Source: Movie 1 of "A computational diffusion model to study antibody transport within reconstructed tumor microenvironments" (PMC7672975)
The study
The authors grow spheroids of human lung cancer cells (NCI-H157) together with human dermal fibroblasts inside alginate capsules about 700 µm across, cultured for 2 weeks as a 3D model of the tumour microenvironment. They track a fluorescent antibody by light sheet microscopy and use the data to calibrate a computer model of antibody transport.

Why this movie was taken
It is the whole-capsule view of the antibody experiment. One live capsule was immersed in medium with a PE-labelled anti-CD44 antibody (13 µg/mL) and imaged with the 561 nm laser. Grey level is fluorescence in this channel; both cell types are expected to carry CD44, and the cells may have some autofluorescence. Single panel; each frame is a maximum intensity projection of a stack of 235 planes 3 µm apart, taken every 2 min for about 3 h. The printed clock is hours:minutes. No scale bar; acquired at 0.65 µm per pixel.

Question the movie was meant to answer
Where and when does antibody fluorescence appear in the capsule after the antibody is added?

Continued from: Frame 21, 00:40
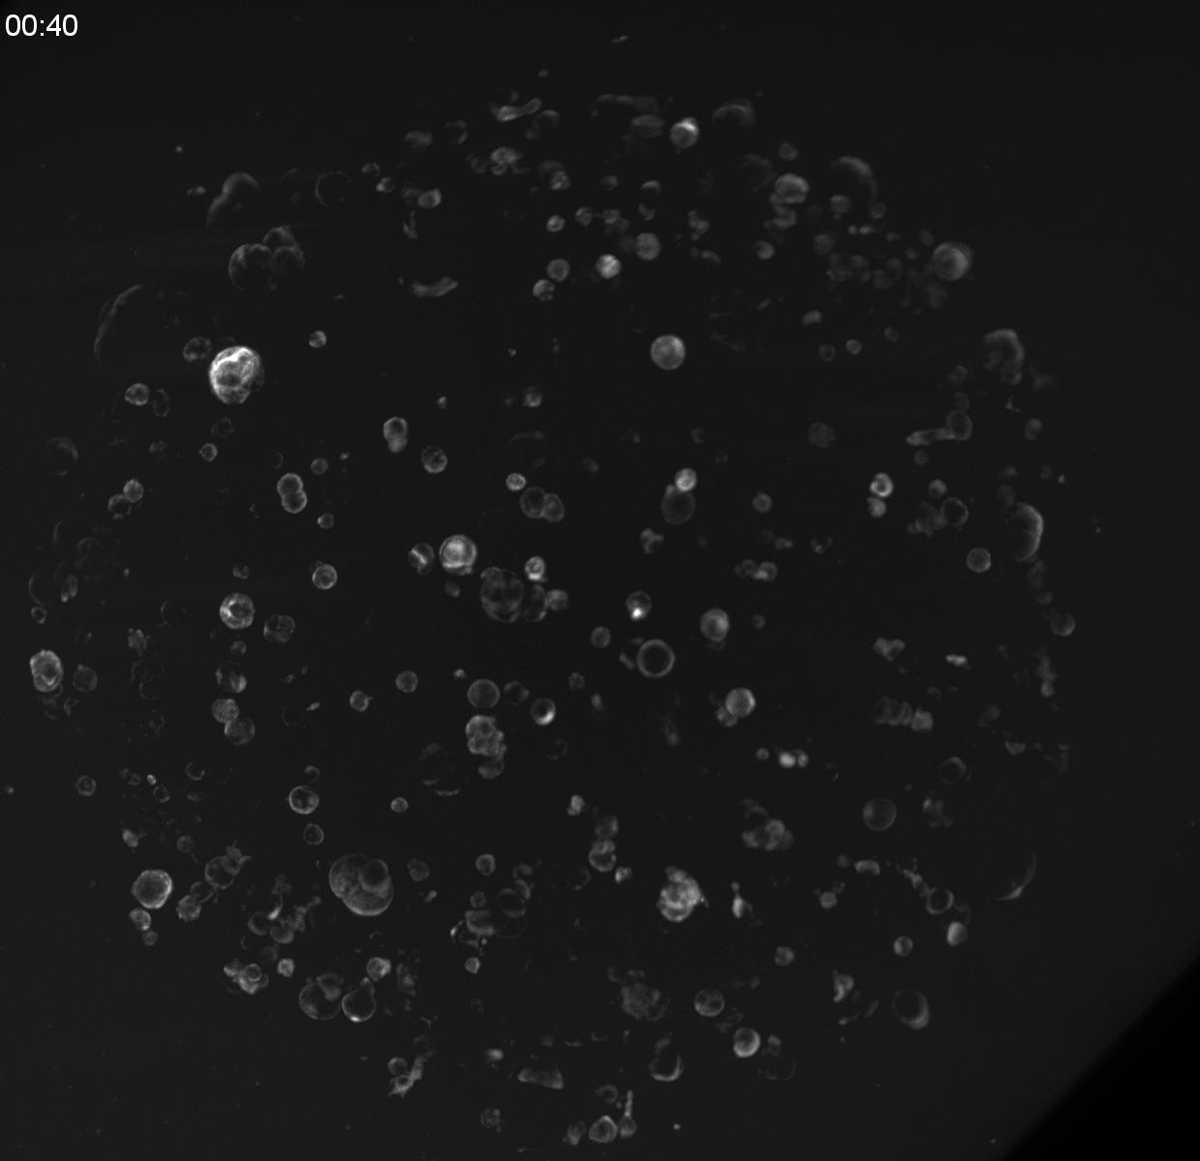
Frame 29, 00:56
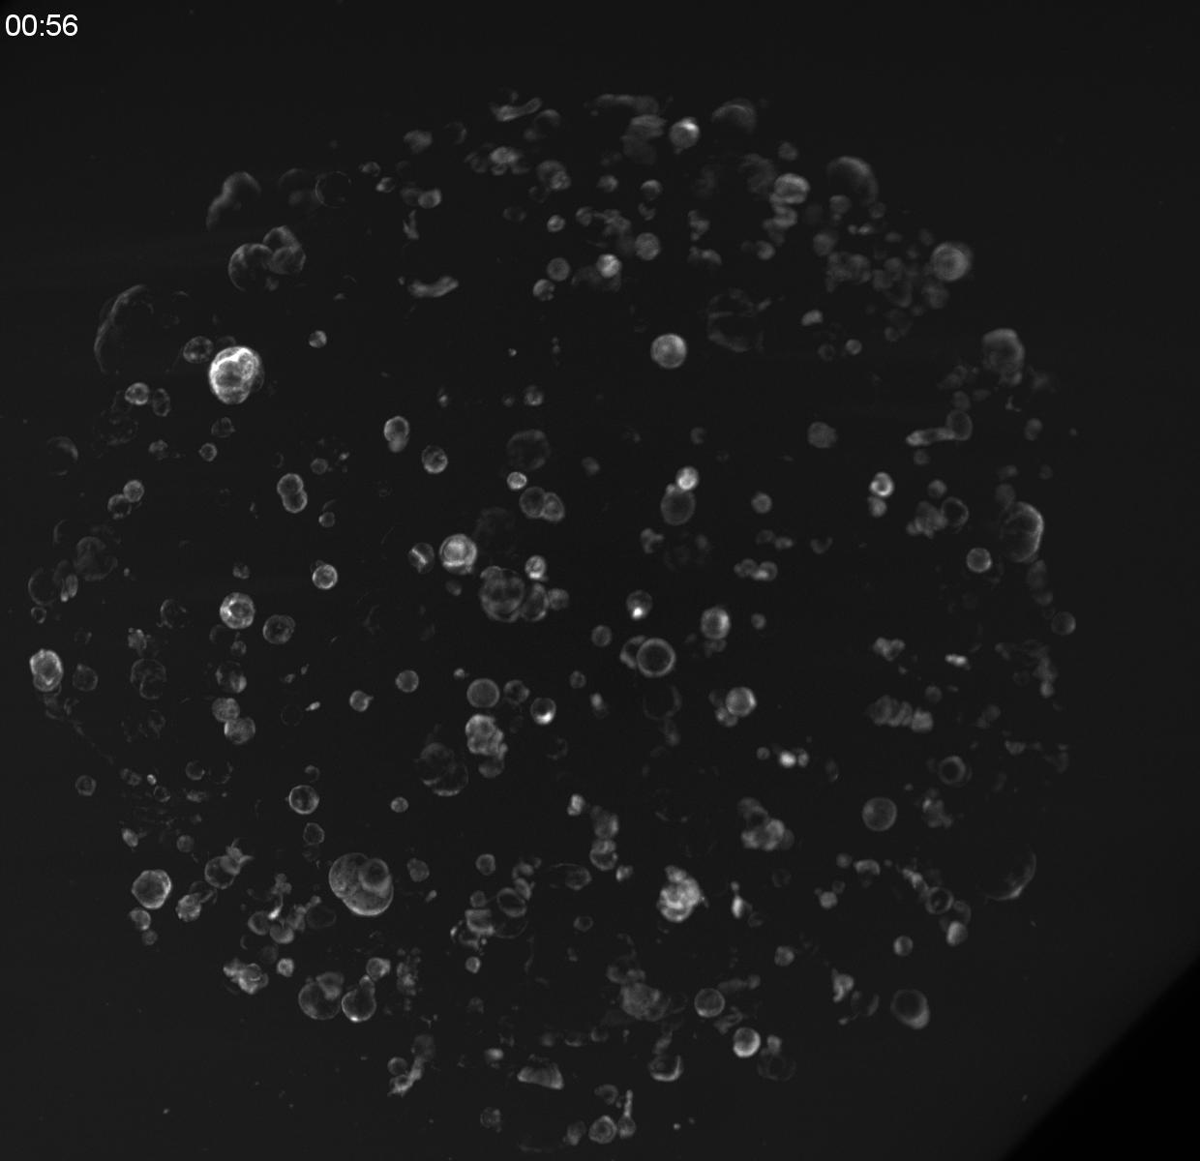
Antibody binding is slowing on its earliest targets while later ones keep loading. Small cells labelled in the first minutes gain only about a tenth over these 16 minutes, so their surface CD44 may be nearing equilibrium with the antibody around them. The wider set of small cells now visible gains about half, however, so most of the culture is not there yet.

Several large bodies near the middle, absent or only faint arcs at 00:40, gain outlines gradually. Below the middle, a cluster marked mainly by an outward-facing arc now shows lobes on its inward side as well. At the right margin, a large outward crescent has extended into a nearly complete outline. Label is therefore still spreading from exposed to sheltered membrane, though faint clusters also emerge near the left margin, so depth in the capsule is not the only delay. Cluster size, local matrix or low CD44 could contribute.

The strong central ring keeps its dark interior, showing that a closed rim need not mean penetration; it could equally be a cell with label only on its surface.

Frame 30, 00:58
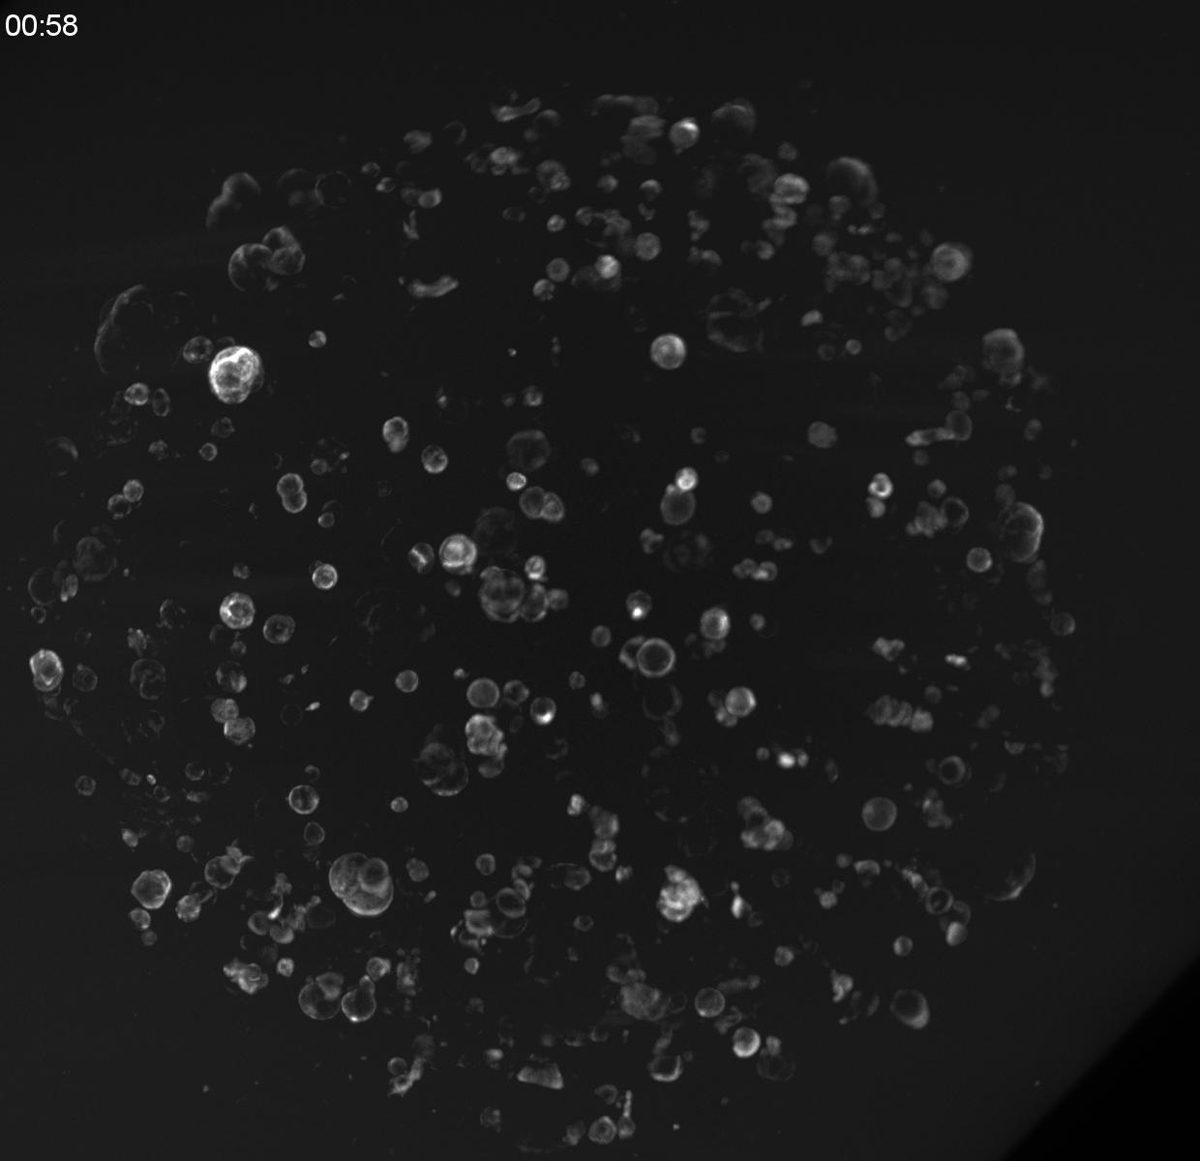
The culture gains little label that can be trusted over these two minutes. Cells and the haze of free antibody brighten together by about 6 to 7%, and a joint step of that kind points to an illumination or display change rather than to CD44 binding. Just below the middle, thin, broken arcs suggest a large, rounded cluster that was already present as faint fragments at 00:56. Antibody is probably starting to bind the surface of another late target, but the general brightening alone could make it clearer. A lobed cluster above and to the right of the strong central ring is perhaps slightly clearer too, with the same reservation.

Left of the bright central body, a probable touching pair keeps a line between its halves that is brighter than their outer edges. The line was already there at 00:00, so antibody probably entered this contact early, where two labelled membranes lie together; contacts are not always sealed. Local CD44 enrichment or overlapping structures could contribute.

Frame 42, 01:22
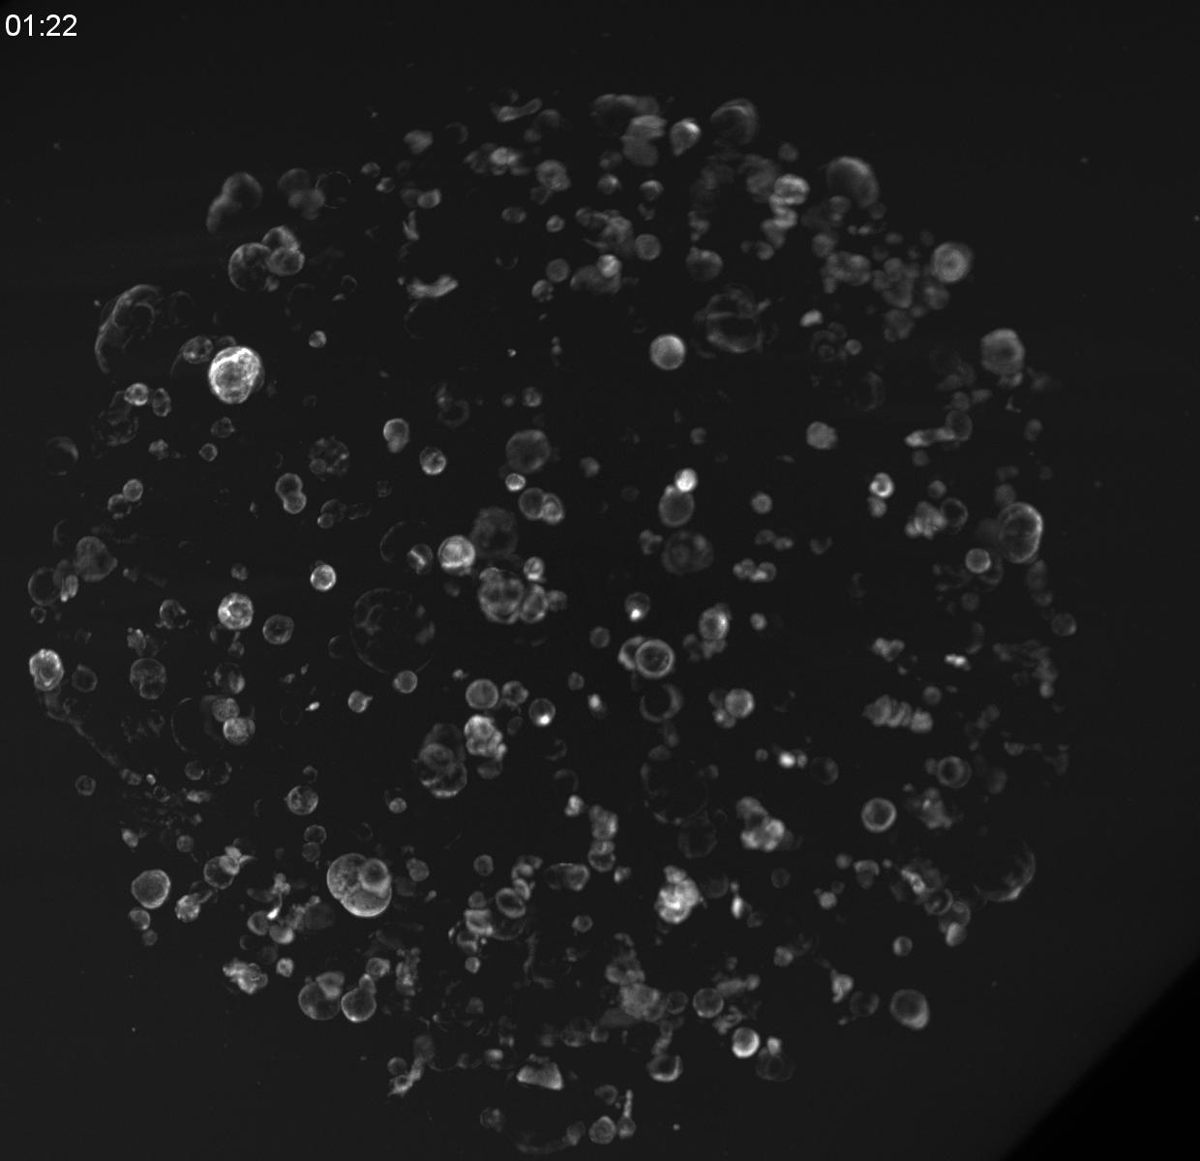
Antibody is now labelling the slowest targets, large clusters, while most small cells labelled early change little. The large, faint cluster just below the middle gains a nearly complete, beaded outline. It strengthens gradually while neighbouring cells hold position, so I can now favour continuing CD44 binding over the brightness change I considered at 00:58. A second large cluster, left of the middle and about 55 µm across, likewise goes from fragments to a thin contour with a few short arcs inside.

Other clusters are filling in: one right of the middle changes from a smudge to a lobed body, and one below and left of the middle gains clear inner contours. At the upper left margin, the large outward crescent now has curved lines on its inward side, so sheltered membrane is still acquiring antibody. A thin curved line along the lower left margin has also become continuous; it could be the edge of a larger aggregate, a cell layer or labelled matrix.

The largest outlines stay much fainter than small cells beside them in the projection. Such neighbours may lie hundreds of micrometres apart in depth, so slower arrival at deeper clusters remains possible alongside low CD44 or dense surface matrix. Their dark interiors could be unreached cells or a hollow lumen.

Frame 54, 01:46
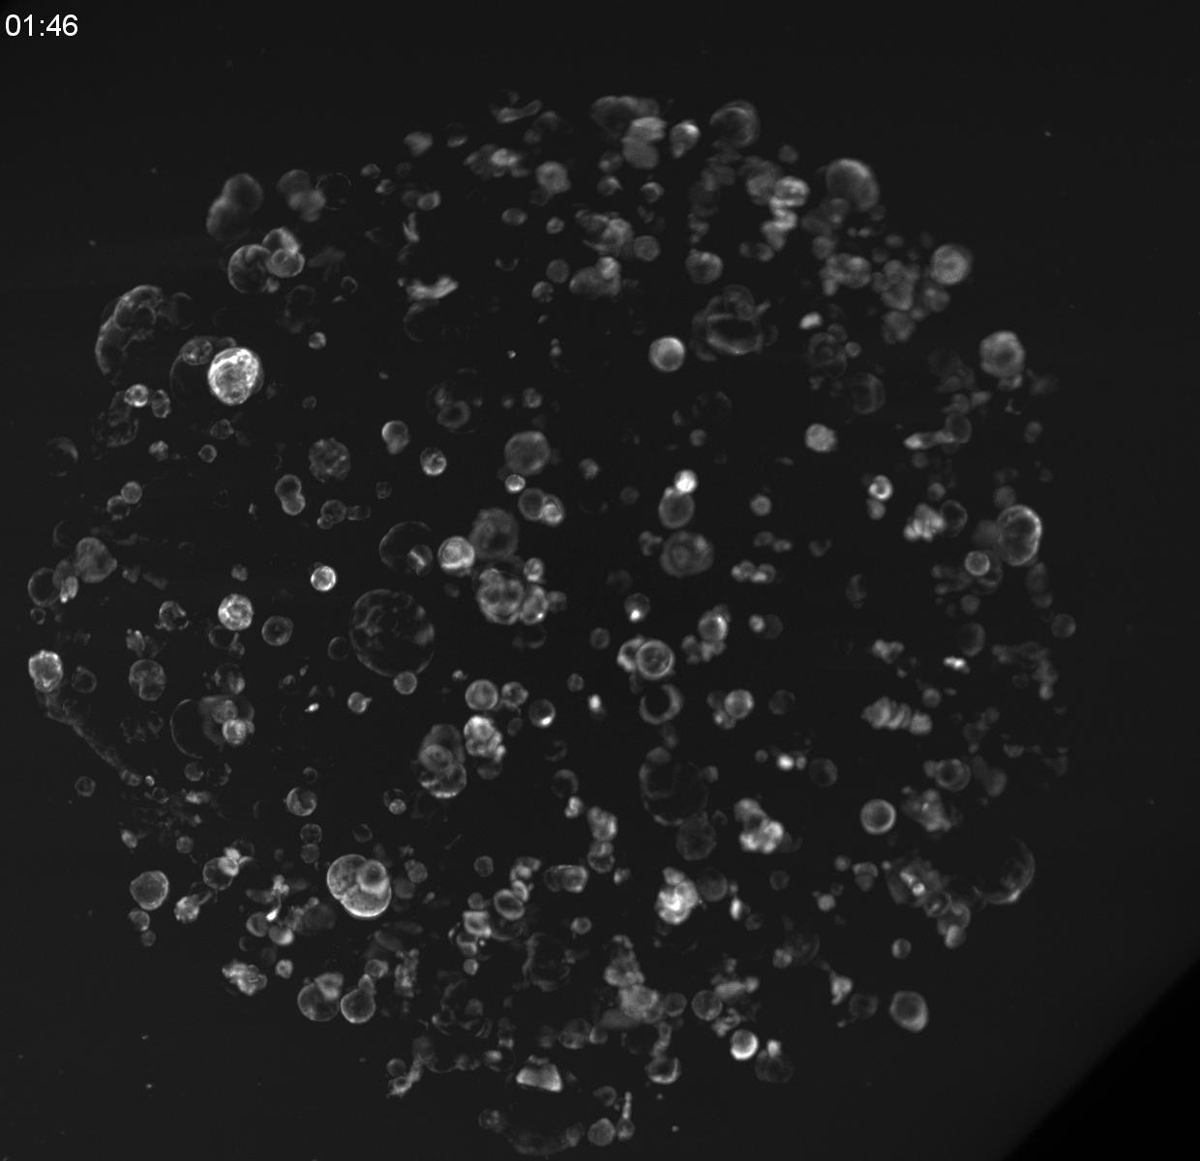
Antibody binding is now filling in the late, large clusters, while most small cells labelled early hold steady, as expected near equilibrium. The big cluster left of the middle strengthens from a thin contour into a nearly closed outline with many short curved borders inside, and its signal more than doubles. Antibody is therefore reaching more of its cells' surfaces, though borders on its upper or lower face would project inward too. The large margin cluster at the upper left likewise gains lobes on its sheltered side.

The cluster just below the middle also about doubles: its left edge thickens and a faint curved inner border emerges, while the rest of its interior stays dark. Its smaller neighbour gains even more in proportion, and faint new outlines emerge beside the bright lower cluster and farther below, so some targets are only now binding detectable antibody. Slow arrival, a dense surface matrix or low CD44 could explain the delay.

Left of the bright central body, a larger rounded outline now partly surrounds the body with the bright line. That body keeps its own rim and has shown the same line since the start, so the line is still best read as its internal contact. The larger outline is probably a late cluster beside it or at another depth.

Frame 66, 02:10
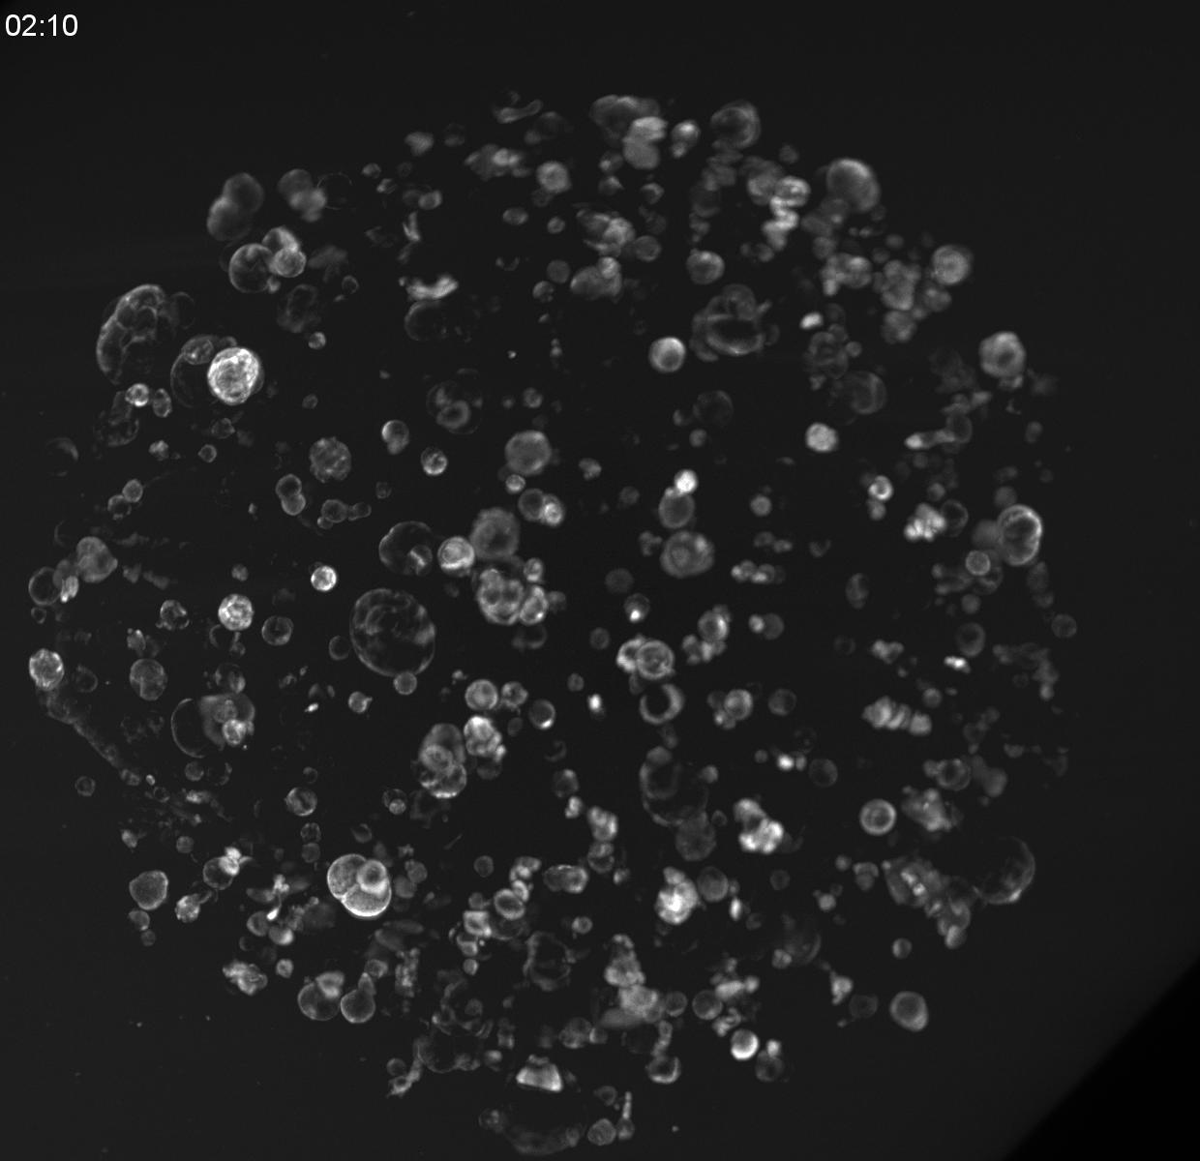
Antibody is still binding slowly to the large, late clusters, while most small cells labelled early are steady. The big cluster left of the middle gains a firmer, closed contour, and its internal arcs strengthen, so its signal rises by about two thirds, though its centre stays dim. This gradual rise with no shift in position fits continuing CD44 capture, limited by access or slow supply rather than by antibody reaching the site for the first time.

The cluster just below the middle strengthens by a similar factor: its left edge thickens further and its curved inner border becomes clear, so antibody is probably reaching some cell surfaces there too, or binding a lobe above or below. The upper left margin cluster now shows more sharply bordered lobes. Faint rounded bodies also appear or strengthen nearby and around the middle, so late recruitment has not ended.

A minority of early cells dim slightly; bleaching, receptor internalisation or movement could explain that. The late gains look clearest in the left half, but that half is also imaged more sharply.

